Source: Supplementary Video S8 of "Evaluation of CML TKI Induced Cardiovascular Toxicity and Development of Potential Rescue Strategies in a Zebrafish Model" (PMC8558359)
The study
The authors treat zebrafish embryos with tyrosine kinase inhibitors used or being developed for chronic myeloid leukaemia, and examine body shape, blood vessels and blood circulation. They also test co-treatment with common anti-hypertensive drugs.

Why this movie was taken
It is one of a set of live recordings of circulation under different drug combinations. The label printed in the frame gives the treatment: ponatinib (3 µM, a kinase inhibitor) together with azilsartan (30 µM, an angiotensin receptor blocker). Drugs were added together at 2 days post fertilisation and embryos were examined at 4 days. The line named in the study is Tg(kdrl:EGFP), with green endothelial cells, but this view appears to be transmitted light from a stereo zoom microscope, with no fluorescent marker visible. Single panel showing part of one embryo. No clock or scale bar is visible in the frames supplied; frame interval and playback speed are not stated.

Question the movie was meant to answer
What is the state of blood circulation in an embryo given both drugs, and where in the field, if anywhere, is movement of blood seen?

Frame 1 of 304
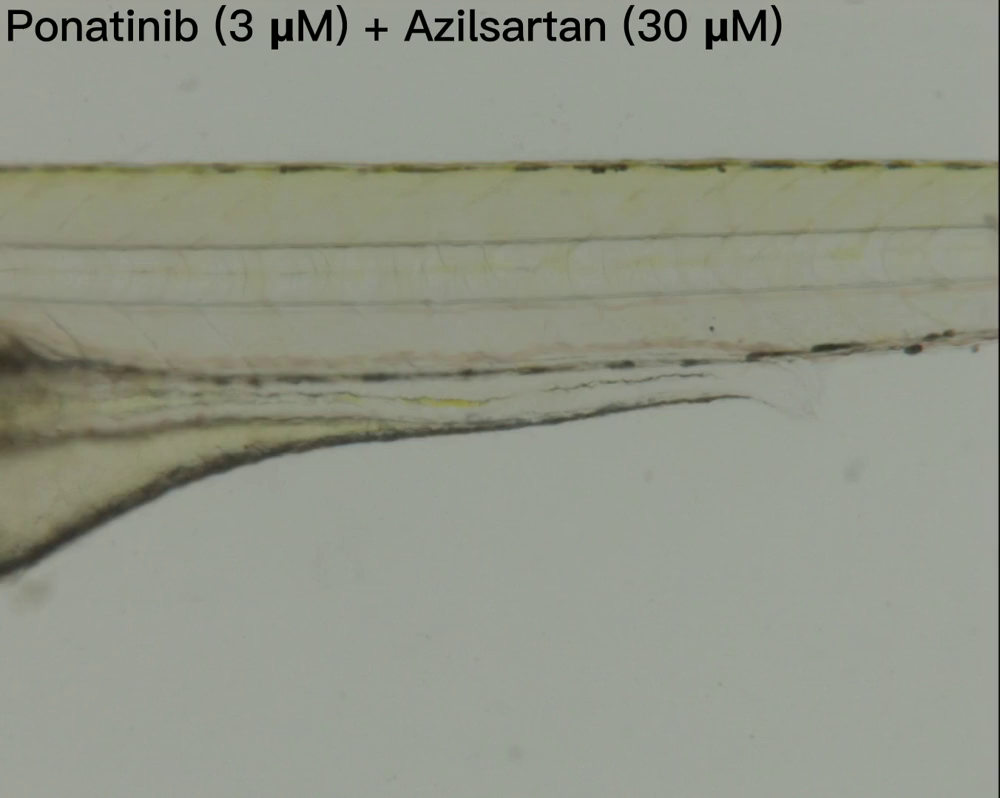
The trunk of a 4-day zebrafish embryo carries a simple closed circuit. The heart, outside this view toward the head, normally pumps erythrocytes tailward through the dorsal aorta beneath the notochord. Blood returns headward through the posterior cardinal vein below, and fine intersegmental vessels link the two past the muscle blocks. Ponatinib inhibits BCR-ABL but also VEGF receptors and other kinases that support endothelium, and in patients it is linked to hypertension and vascular occlusion. Azilsartan blocks the angiotensin II type 1 receptor, lowering vascular tone. The recording asks whether blood still moves when both drugs are present.

The trunk axis is straight here, with an intact notochord, oblique muscle-block boundaries, and gut running above the tapering yolk extension to the vent. Haemoglobin already marks both limbs of the circuit: a broad band just above the ventral pigment cells fits the vein, and a thinner, fainter one hugging the underside of the notochord fits the aorta. A small dark body, probably an erythrocyte, sits between them in a segmental vessel about three muscle blocks ahead of the vent. A still frame cannot distinguish flowing from stalled blood; displacement of this material along the vessels in later frames would reveal flow.

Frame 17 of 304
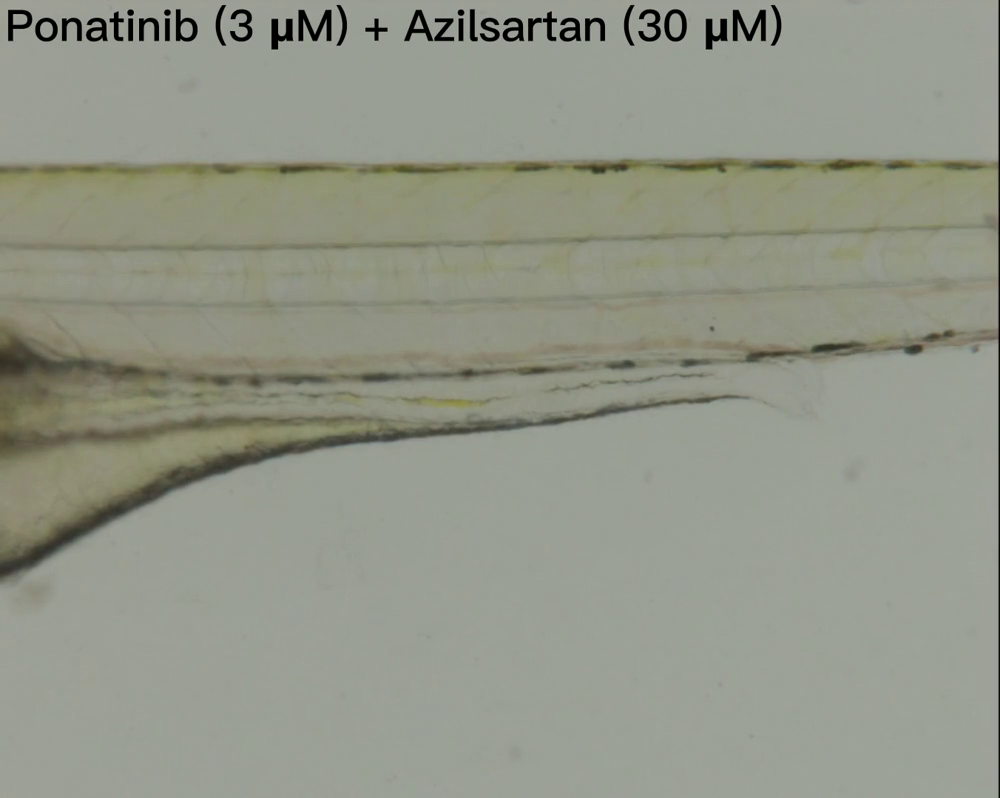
The embryo's blood is circulating in both axial vessels. In the vein, darker erythrocyte groups and paler plasma-rich gaps slide headward together, covering roughly two thirds of a muscle block in these 16 frames, while the pigment cells and muscle-block boundaries stay put. Beneath the notochord, fainter groups move the opposite way, tailward, as expected of the dorsal aorta. Opposite directions in the two vessels rule out body drift and identify artery and vein by their flow. The heart must therefore be pumping, although it is out of view.

The file shows a new image only every two or three frames, so the cells appear to hop between holds, which is not a stop-start flow. The dark body in the segmental vessel ahead of the vent stays between aorta and vein, so flow in this fine side branch is far slower than in the main trunks. Embryo and gut hold their positions.

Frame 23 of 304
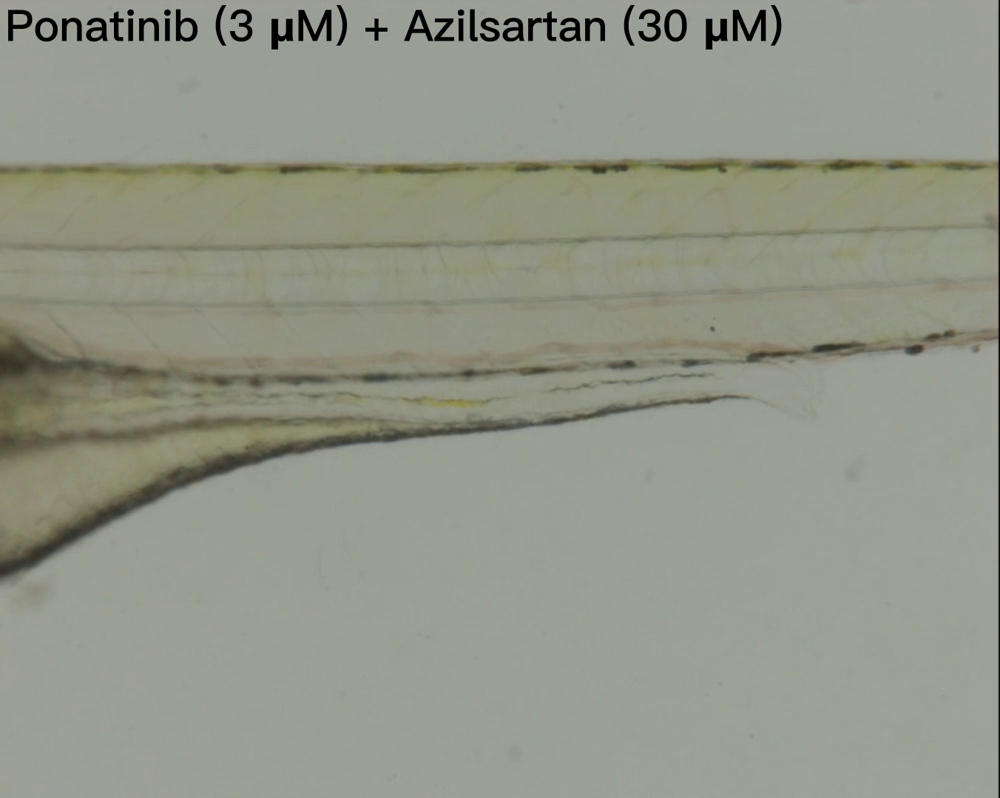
The vein carries its erythrocytes a further quarter of a muscle block headward in these six frames, and the aorta carries its own nearly half a block tailward. The shift in the vein's patchiness is a moving pattern of cells and plasma: the same dark and pale stretches reappear a little nearer the head in each new image. The vein neither empties nor swells, because inflow from the tail matches outflow toward the heart.

The aortic stream advances farther per image than the venous one, which fits a narrower vessel fed directly by the heart. In the segmental vessel ahead of the vent, the dark cell body lies lower than at the start, nearer the vein, so this branch probably drains ventrally. It moves only a small fraction of the distance covered in the main trunks. Slow, sparse transit of single cells is plausible in such a narrow branch, where a cell nearly fills the lumen.

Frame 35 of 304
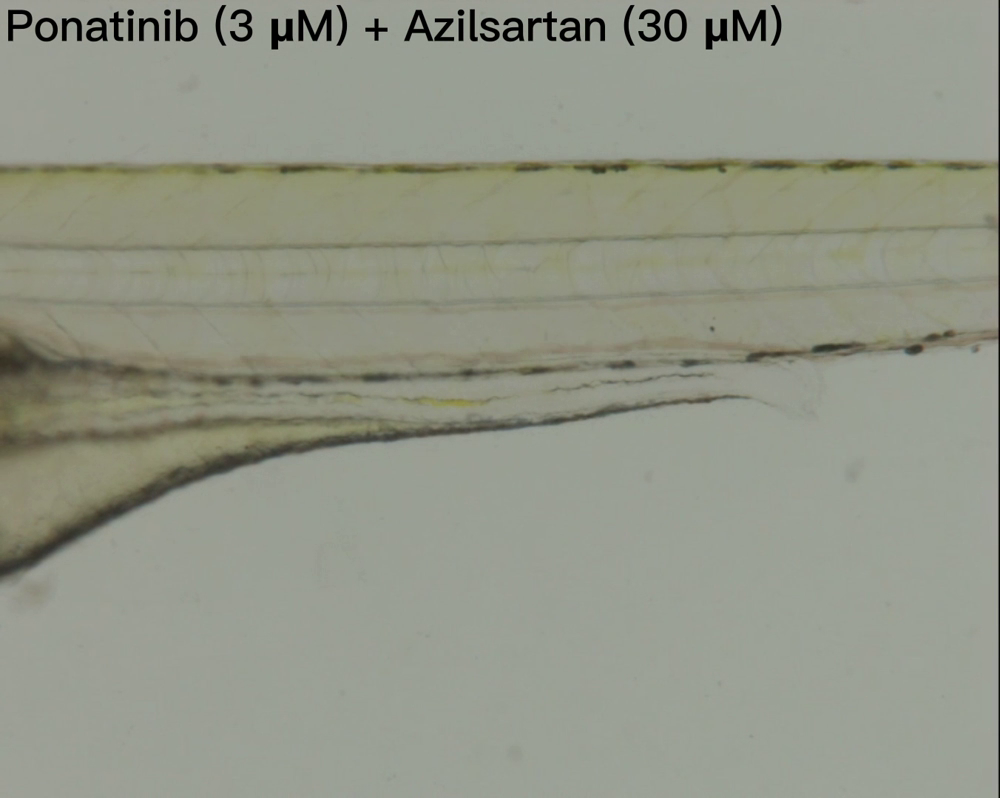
The heart's beat now shows in the aorta. Aortic erythrocytes creep tailward around frames 24 to 29, then surge about three times farther per image by frame 31, and this acceleration fits an ejection arriving from the heart. Over the whole interval they advance nearly a muscle block. The vein, lying beyond the tail loop and segmental vessels that damp the pulse, moves its cells headward almost evenly, by about two thirds of a block.

The lone cell in the segmental vessel ahead of the vent has dropped further and now lies just above the vein, supporting ventral drainage there. The fainter aortic tint along part of the mid-trunk is a plasma-rich stretch travelling tailward, not an emptying vessel. Blood is thus moving in artery, vein and at least one fine branch with both drugs present. One embryo cannot show which drug sets the speed.

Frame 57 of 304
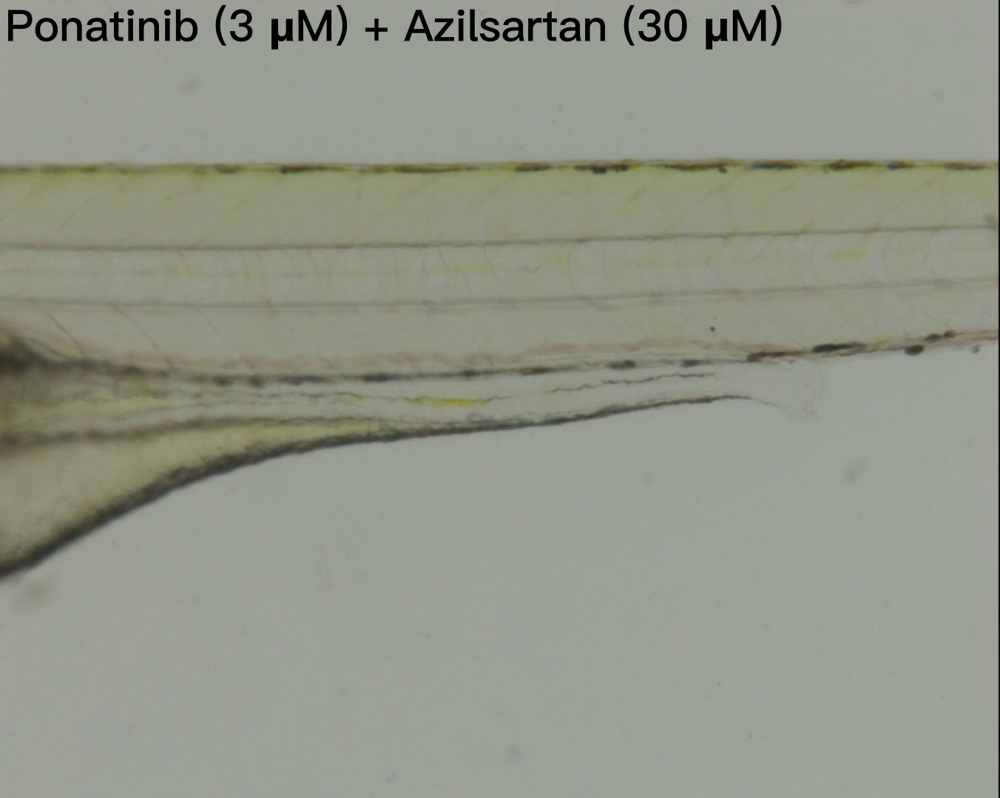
The vein keeps carrying its blood headward at a steady rate, by a little more than one muscle block over this interval. The row of uneven patches is the cargo itself: groups of erythrocytes alternate with plasma-rich gaps, and each patch shifts headward past the stationary pigment cells while keeping its neighbours. Stalled, packed cells would hold their arrangement, so this is flow and not a fixed pool.

The aorta advances tailward by about one and a quarter blocks, with a modest surge near frame 45 between slower steps, as expected of a beating heart. The single erythrocyte in the segmental vessel ahead of the vent reaches the upper edge of the vein by about frame 47, after which the branch looks empty again. This vessel therefore drains into the vein, but only occasional cells use it. The yolk and gut show little movement, so neither disturbs the reading.

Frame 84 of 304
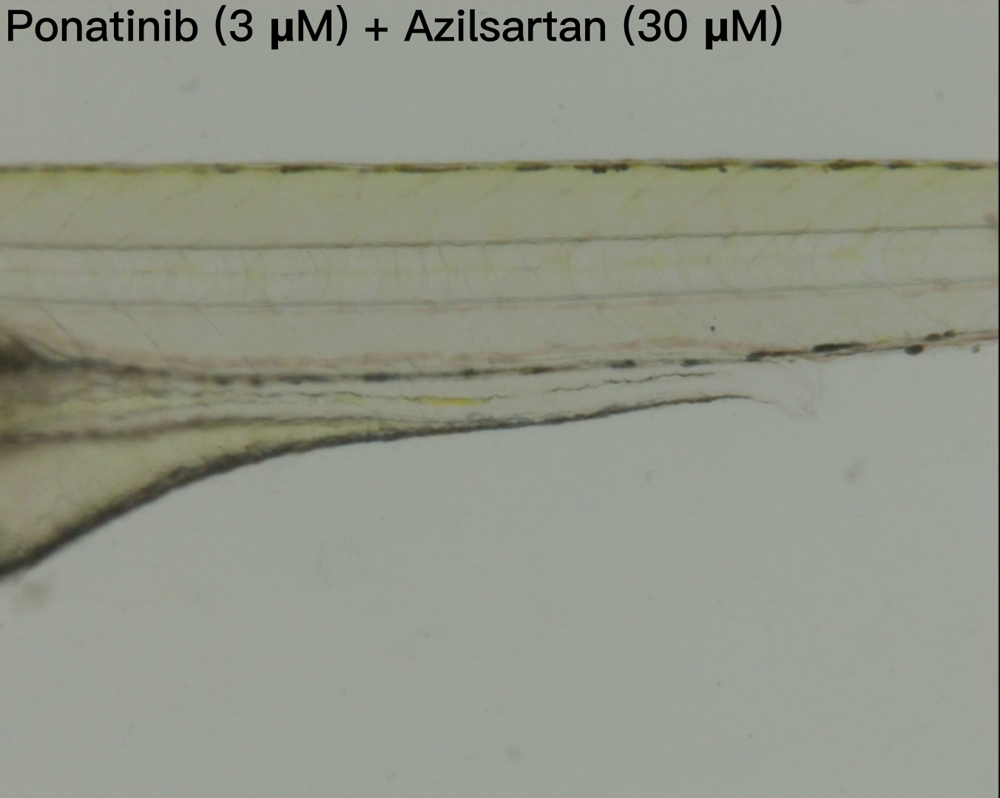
The heart drives at least one full, clear cycle through the trunk here: aortic erythrocytes surge tailward near frame 63 and again near frames 77 to 82, with slow steps between. That is about 16 frames from one surge to the next. The vein still runs headward, covering roughly one and a half muscle blocks, and its cells keep a nearly constant pace.

A pale, plasma-rich gap passes the vent and moves headward during this interval, so the paler look of parts of the vein is a change in what is flowing through, not loss of blood. About two and a half blocks ahead of the vent, another segmental vessel carries dark material ventrally along the notochord, a second sign of drainage by the fine branches. In the hindgut just before the vent, the folded lumen line begins to lift very slightly relative to the notochord, probably from slow gut-muscle tone.

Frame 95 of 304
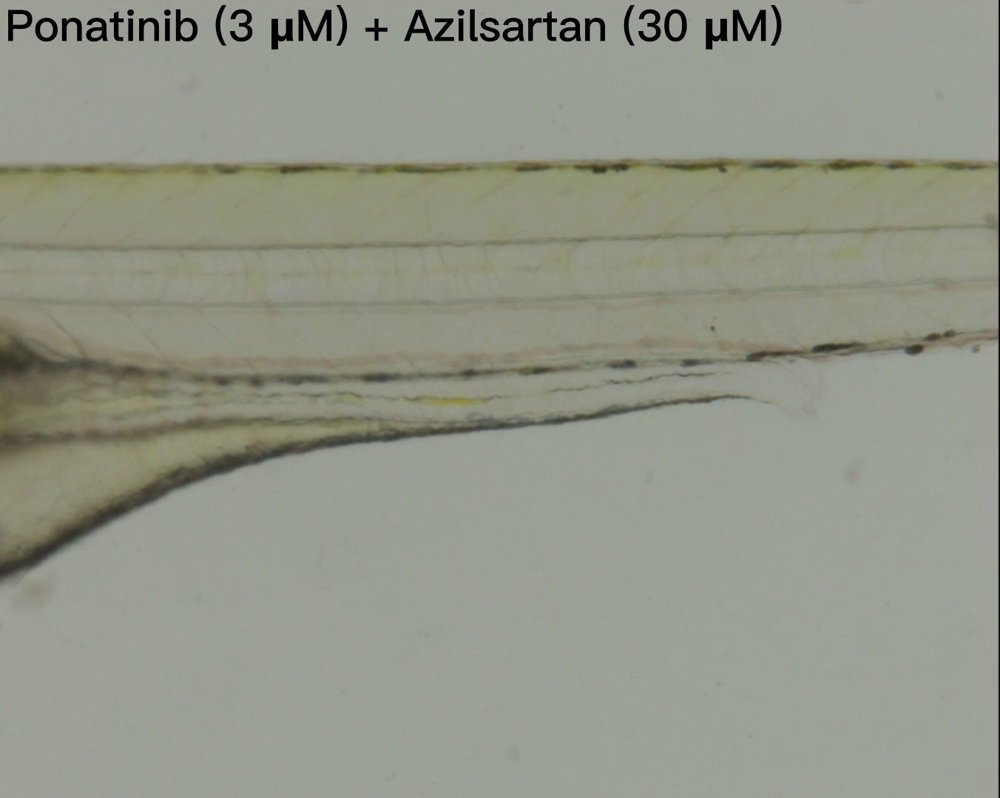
The circulation continues without interruption. Venous erythrocyte groups move about half a muscle block headward in these 11 frames. Aortic cells move nearly a whole block tailward, starting slowly and then surging by frames 92 to 95. This surge follows the last one at roughly the same spacing, so the heart is beating in a regular rhythm at least over these cycles.

The vein keeps its filling because cells arriving from the tail replace those leaving toward the heart. The pale gap that passed the vent earlier has moved headward with the stream, showing that the sharpening and fading patches are mostly cells and plasma in transit. The hindgut folds near the vent keep almost the same arrangement. Their slight lift has not reversed, which fits slow tone in the gut wall better than a rapid peristaltic wave.

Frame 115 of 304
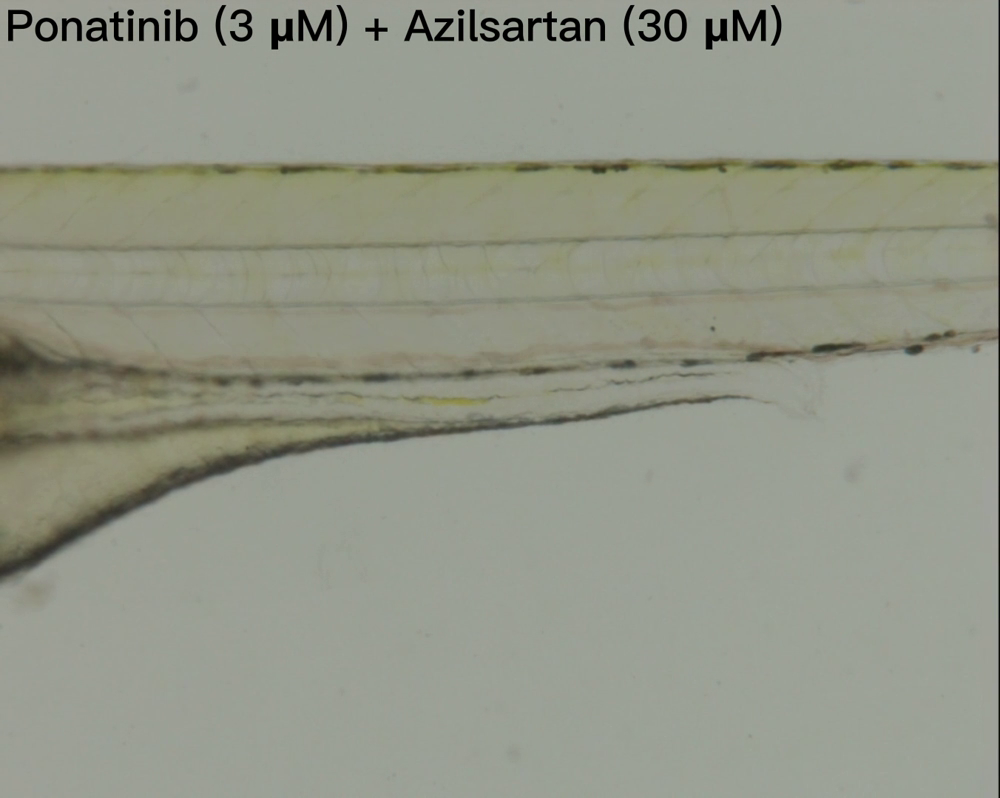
The vein carries its blood about one muscle block headward, and the aorta still runs tailward. A pale, plasma-rich stretch enters the mid-trunk aorta and lengthens as it moves toward the tail, so the arterial stream briefly carries fewer erythrocytes. It is displaced with the flow and does not spread in both directions, so this is uneven packing of circulating cells and not aortic emptying or a clot.

The uneven packing of the vein is likewise in motion: its darker groups advance past fixed pigment cells. Around frames 97 to 105 more dark material descends through the segmental vessel about three blocks ahead of the vent and merges with the vein, so that branch remains open and lightly used. The hindgut lumen line just before the vent is now visibly more arched than at the start of the recording, a slow change in the shape of the gut wall.

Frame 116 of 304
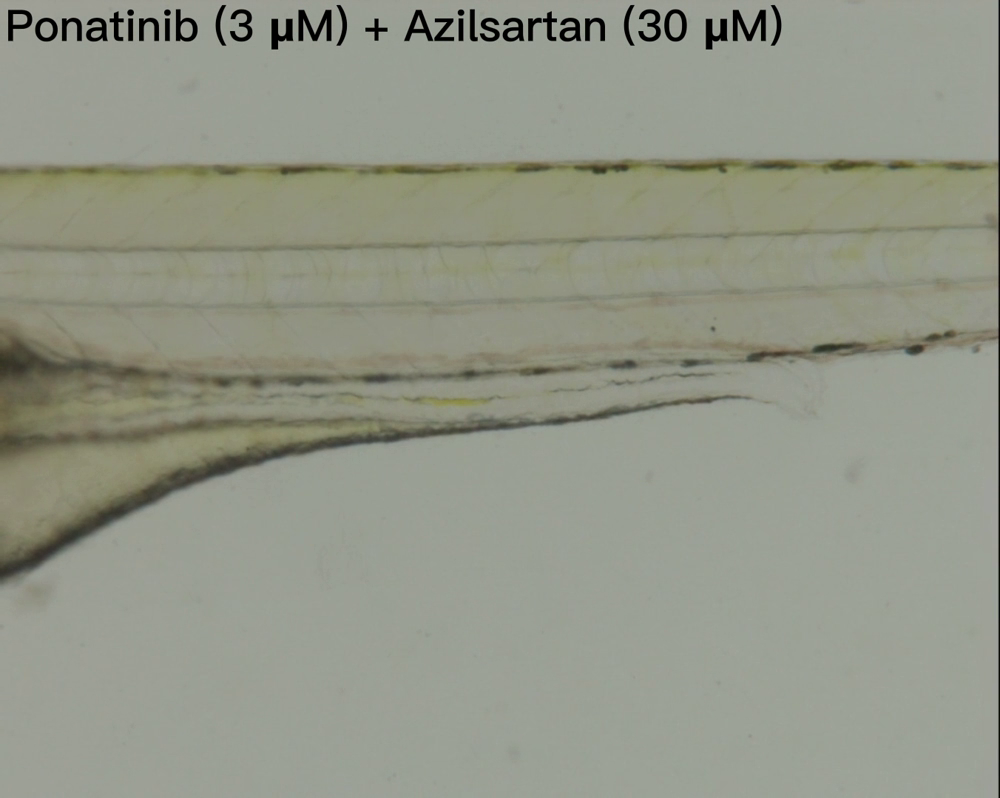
Blood visibly moves even in this single step. Frame 116 brings a new image, and in it the vein's erythrocyte pattern has jumped about one eighth of a muscle block headward, while the pigment cells beneath it have not moved. The aortic pattern shifts tailward by about a fifth of a block.

Sharpness also changes in bloodless tissue because the image is refreshed, but a refresh cannot displace the venous pattern one way and the aortic pattern the other. The change in the vein is therefore mainly flow, with some compression added. The pattern is still recognisable after the jump, so the cells travel together at similar speed, as expected of a slow, smooth venous stream. The gut does not change measurably in so short a time.

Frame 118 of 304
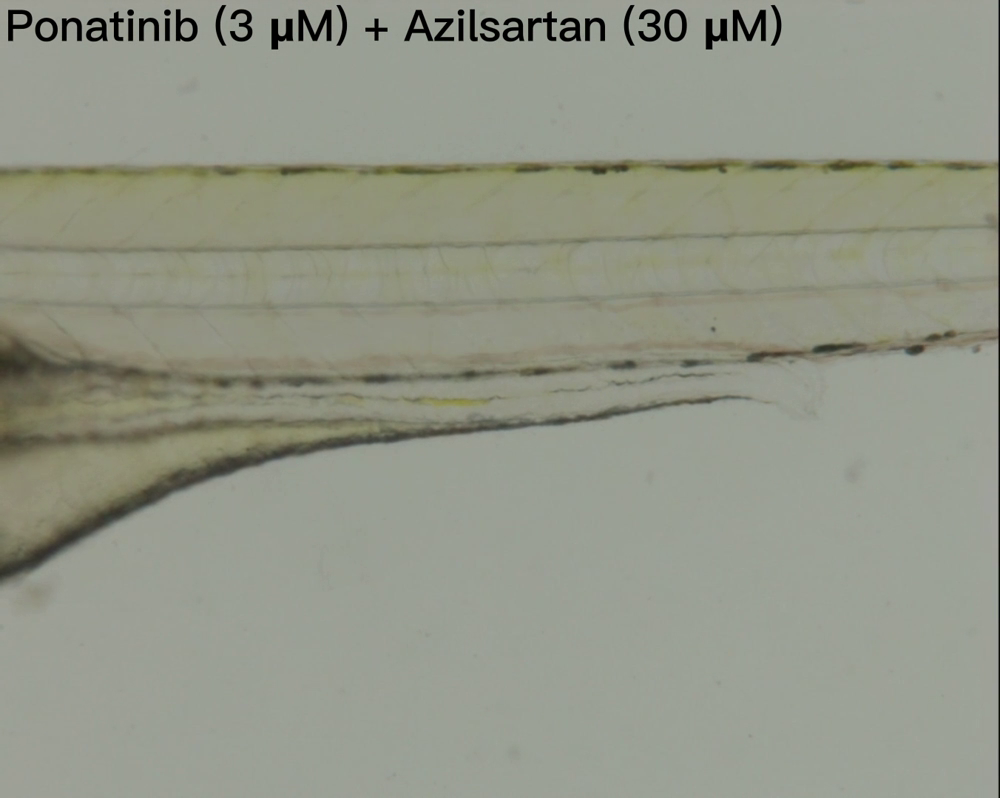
The vein moves its erythrocytes another eighth of a muscle block headward in this one image step, and aortic cells move a similar distance tailward. The arterial step is half the previous one, consistent with slowing after a surge, though a single step is weak evidence.

A slender dark body, probably one erythrocyte, appears in frame 118 between the aorta and the vein, in a segmental vessel about four muscle blocks ahead of the vent. The space was clear in frame 116, so the cell entered within one image step. It shows that this branch too is open to blood, unlike the fixed oblique lines nearby, which are muscle-block boundaries. One view of it cannot give its direction. Segmental perfusion in this embryo is thus intermittent, with single cells crossing at intervals, while the two main trunks stay filled.

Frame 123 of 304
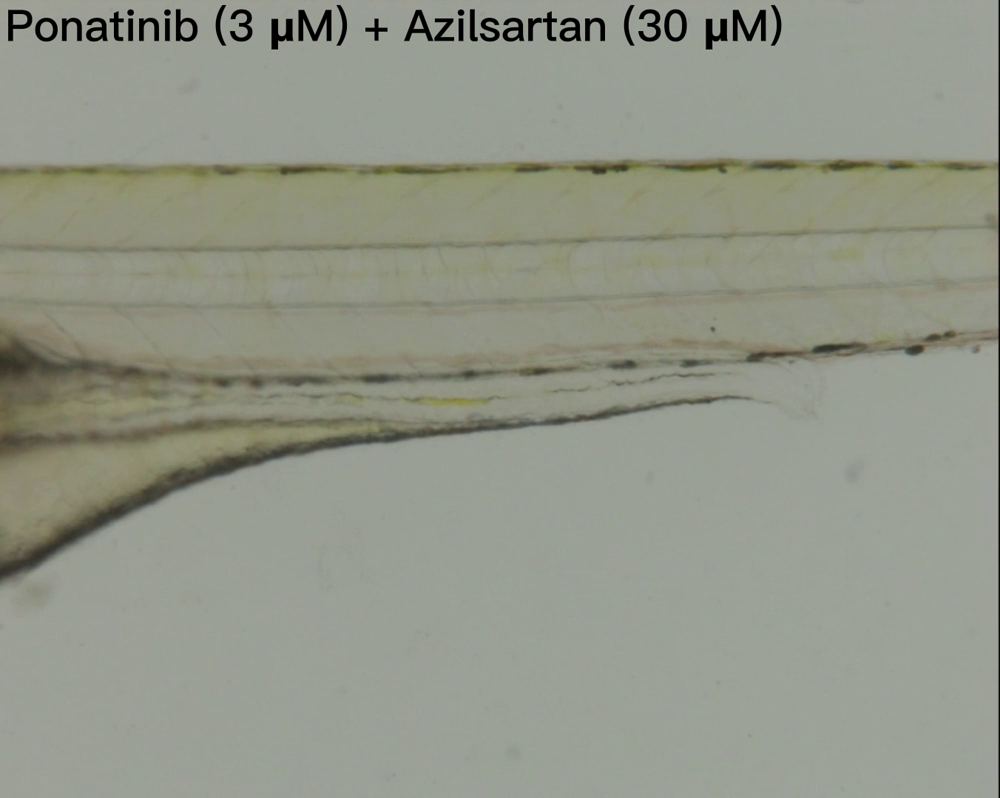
Aortic blood surges tailward again, gaining nearly half a muscle block in these five frames, most of it in the last image. Venous blood moves about a quarter block headward at its usual even pace. The contrast between a jerky artery and a smooth vein fits pressure pulses from the heart being damped by the tail loop and fine branches before blood returns.

The single erythrocyte in the segmental vessel is gone by frame 120, so it crossed or left within a few frames. The paler mid-trunk vein is a passing stretch with fewer cells, moving with the rest of the stream, although image softening also lowers contrast. The gut folds and yolk margin do not rock with the pulse, so these soft tissues are a poor guide to whether the heart is beating.

